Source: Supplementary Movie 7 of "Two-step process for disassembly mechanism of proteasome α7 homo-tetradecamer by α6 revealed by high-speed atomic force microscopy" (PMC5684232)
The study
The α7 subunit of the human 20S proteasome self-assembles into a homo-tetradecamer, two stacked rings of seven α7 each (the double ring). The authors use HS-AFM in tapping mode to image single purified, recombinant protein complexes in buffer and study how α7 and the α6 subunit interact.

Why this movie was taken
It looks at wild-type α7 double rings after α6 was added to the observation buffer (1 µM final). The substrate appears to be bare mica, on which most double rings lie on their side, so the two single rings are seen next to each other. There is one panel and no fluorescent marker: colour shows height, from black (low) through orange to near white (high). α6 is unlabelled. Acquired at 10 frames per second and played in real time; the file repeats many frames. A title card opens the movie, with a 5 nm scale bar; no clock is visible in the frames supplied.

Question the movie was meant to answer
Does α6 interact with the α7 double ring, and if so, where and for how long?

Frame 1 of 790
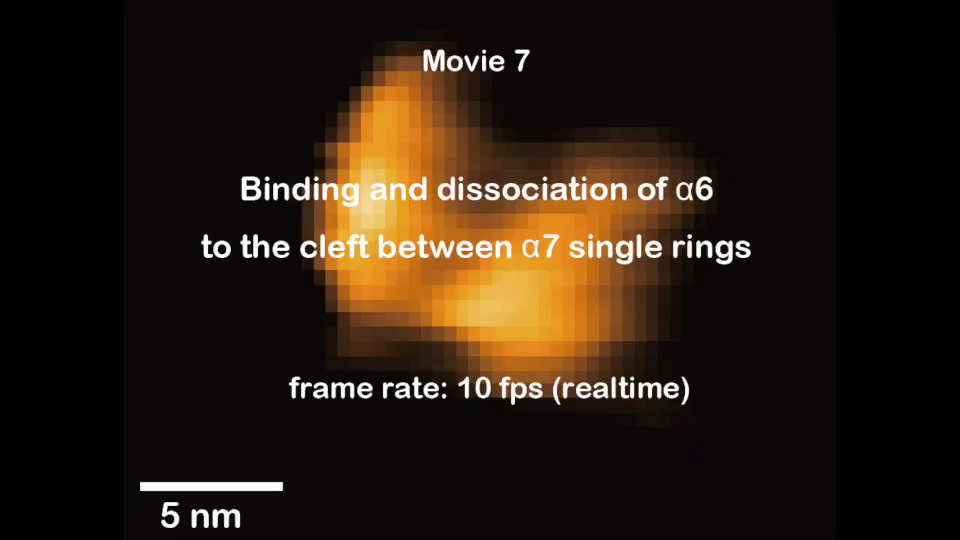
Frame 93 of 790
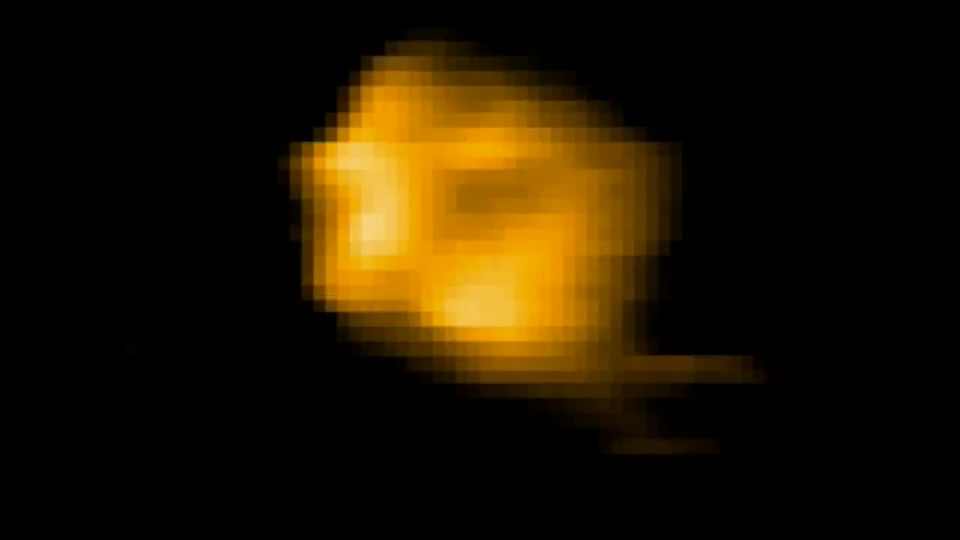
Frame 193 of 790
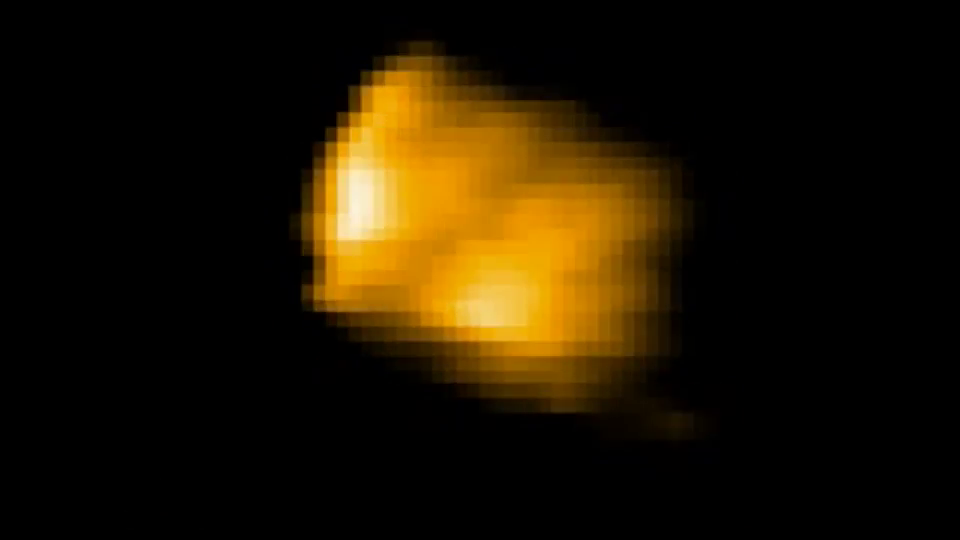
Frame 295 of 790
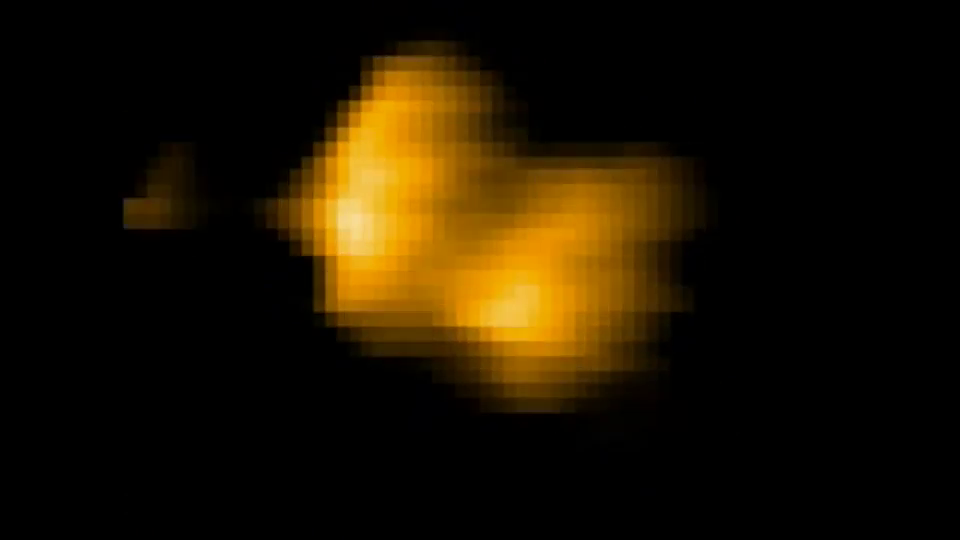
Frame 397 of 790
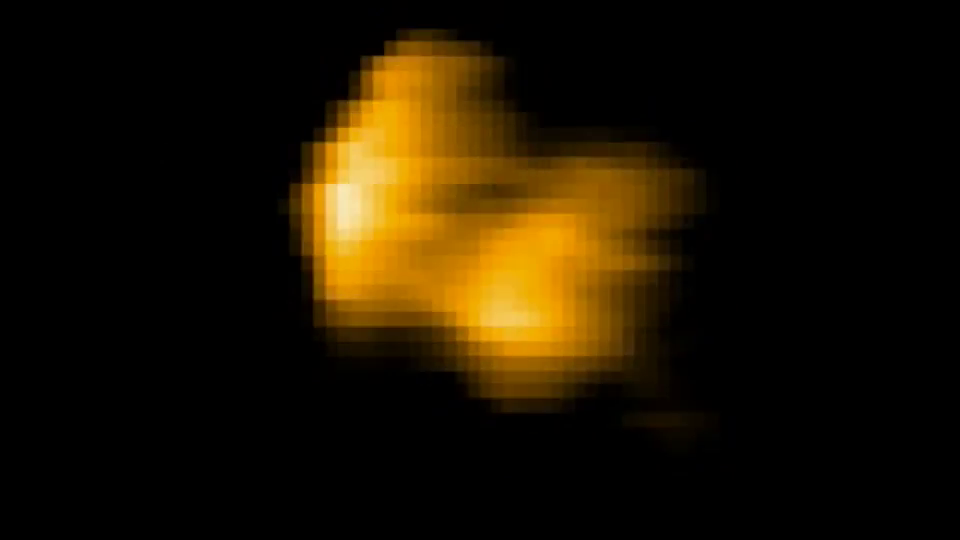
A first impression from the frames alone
Cleft filling takes two shapes that may differ in lifetime: a brief arch across the mouth and a longer broad filling against the taller ring. Seen: at 93 and 293 material bridges the mouth and leaves a pit deeper in the V; each lasts about one image. At 181–193 it forms a broad filling continuous with the taller ring and parted from the other ring by a shallow groove by 193; this is the longest filling, about 0.7 s. Inference: α6 may touch both rims briefly (encounter pose) and occasionally settle on one ring's inner face, where it could use an α6–α7 contact like that of neighbours in the native α ring. Only one long event exists, and a single exponential with a mean near 0.15 s could yield one such event among a few tens, so lifetime alone does not prove two poses. An arch could also be one visit cut short within a scan.

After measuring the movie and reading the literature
Cleft filling's shape does not predict its duration
In one double ring of a proteasome protein, 26 brief fillings of the gap between the rings differed in shape along a continuum, and shape did not reliably predict how long a filling lasted, so two separate binding poses are not shown.

What cannot be tested comes first: there is one molecule, alpha6 is unlabelled, the scan direction is unknown and no reversed scan exists. The number of alpha6 poses therefore stays open; the first reader's claim can only be judged on whether shape and duration go together.

The alpha7 double ring lies on its side with an open, V-shaped cleft. The two described fillings are real. In 236 distinct images, the mouth rises at 93 and 291 while the deeper cleft stays at its empty level, for one image each. From 175 to 193 seven successive images are filled, and the filling is gone at 195.

The proposed link to lifetime is not supported. Of 26 fillings, 11 of 15 deep-weighted and 10 of 11 mouth-weighted ones last one image (p=0.23 by permutation, 0.053 and 0.40 at other thresholds; 0.36 by Fisher). The shapes form a continuum. The long filling itself shifts outward by about 1.3 nm before it is lost.

The scan probably makes some arches. Lower edges at 261, 519 and 735 lie on one scan line, as expected if the visitor left or was lost mid-image. Strong line-locked drops occur in 5 of 36 filled and 5 of 200 empty images. They do not occur at 291 or 115, whose edges slope.

Several results limit my own reading. A single exponential matched to the observed mean gives a seven-image visit with P=0.011, so a tail of long dwells is possible. It would not be surprising: the paper's single-ring traces mix short and long pulses (Fig 2d; Fig S2). Truncation predicts equally many mouth-only and deep-only images; they number 7 and 8, but four of the deep-only ones are in the middle or at the end of longer visits, and among single-image visits it is 6 against 3. Other movies do not help: the cross-linked control has no open cleft, and the wobble and dissociation movies fluctuate by themselves.

Fig 3c of the paper already shows the arch and the start, end and loss of the long visit, all as alpha6 bound to the cleft, without sorting by shape or measuring cleft dwell time. I found no report of two cleft poses. The likeliest reading, about 65%, is visits of variable depth whose apparent shape is partly set by the scan. What is new is a negative count in one molecule; interest is low.

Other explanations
(1) Two alpha6 poses, mouth encounter and settled on the taller ring: about 10%. For: sloping-edged arch at 291; long event broad and joined to the taller ring at 177-189; one 7-image event too long for the matched exponential (P=0.011). Against: 11/15 deep fillings last one image; continuum; material moves outward before loss. The contact face cannot be read at this resolution.
(2) One site, with longer dwells independent of shape (two lifetimes without two shapes): about 10%. For: point (c); the paper's 0-min single-ring trace mixes very short and longer pulses (Fig 2d) and Fig S2 has bars beyond the fit. Against: one long event only.
(3) Every arch is scan truncation: about 5%. For: 261, 519, 735. Against: 291, 115.
(4) Ring wobble closing the cleft: about 5%. Width is unchanged when filled (60.0 v 60.2 bins), but rotation would escape this test and alpha6-free rings also move.
(5) Feedback streaks or tip-dragged material for most fillings: about 5%; plausible for 337, 403, 625 and 651, which hold one- or few-line bars, not for the 7-image event.
(6) Repeated or spliced frames: excluded, the 7 images differ.

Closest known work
Nearest: PMC5684232 (the source, opened). Same: the same arch and long filling in Fig 3c, and a two-step model of cleft encounter then central pore. Different: it does not separate shapes within the cleft. Left as new: only a negative count, that shape did not predict duration in 26 fillings of one molecule, and line-locked edges in some arches.
PMC6539845 (opened, passages): alpha4 and alpha6 bind the double ring by native MS; basis of the transient interaction 'remains elusive'; no poses or dwell times.
PMC8123668 (opened, passages): cryo-EM fluctuations of the double ring without alpha6.
PMC4677347 (opened, passages): 1:7 complex, alpha6 position uncertain.
PMC7496922 (opened, passages): HS-AFM scanning can disrupt bound ligands; other system.
PMC7592071 (not opened, abstract): molecules move while an HS-AFM frame is scanned; same class of artefact, other system.

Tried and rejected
Ring closure as the cause: width unchanged, though insensitive to rotation. Two-component mixtures: one preferred (63.4 v 67.9; 442.0 v 445.5). Shape-duration link: not significant at 3 thresholds, borderline at 80 (p=0.053) and carried mainly by one event. Equal mouth-only and deep-only counts as proof of truncation: withdrawn, because 2 of 8 deep-only images are mid-visit and 2 are at visit ends; single-image visits are 6 v 3. Single exponential as a full account of durations: disfavoured when matched to the mean (P=0.011). Left-edge material as departing alpha6: follows some fillings (117, 195, 295) but also occurs before one (285) and away from them (247, 553); no statistical test. Line-lock test: also fires in 5/200 empty images and 12/290 cross-linked images, so not decisive for one image. The fluctuation measure fires in movies without alpha6, so it does not identify alpha6.

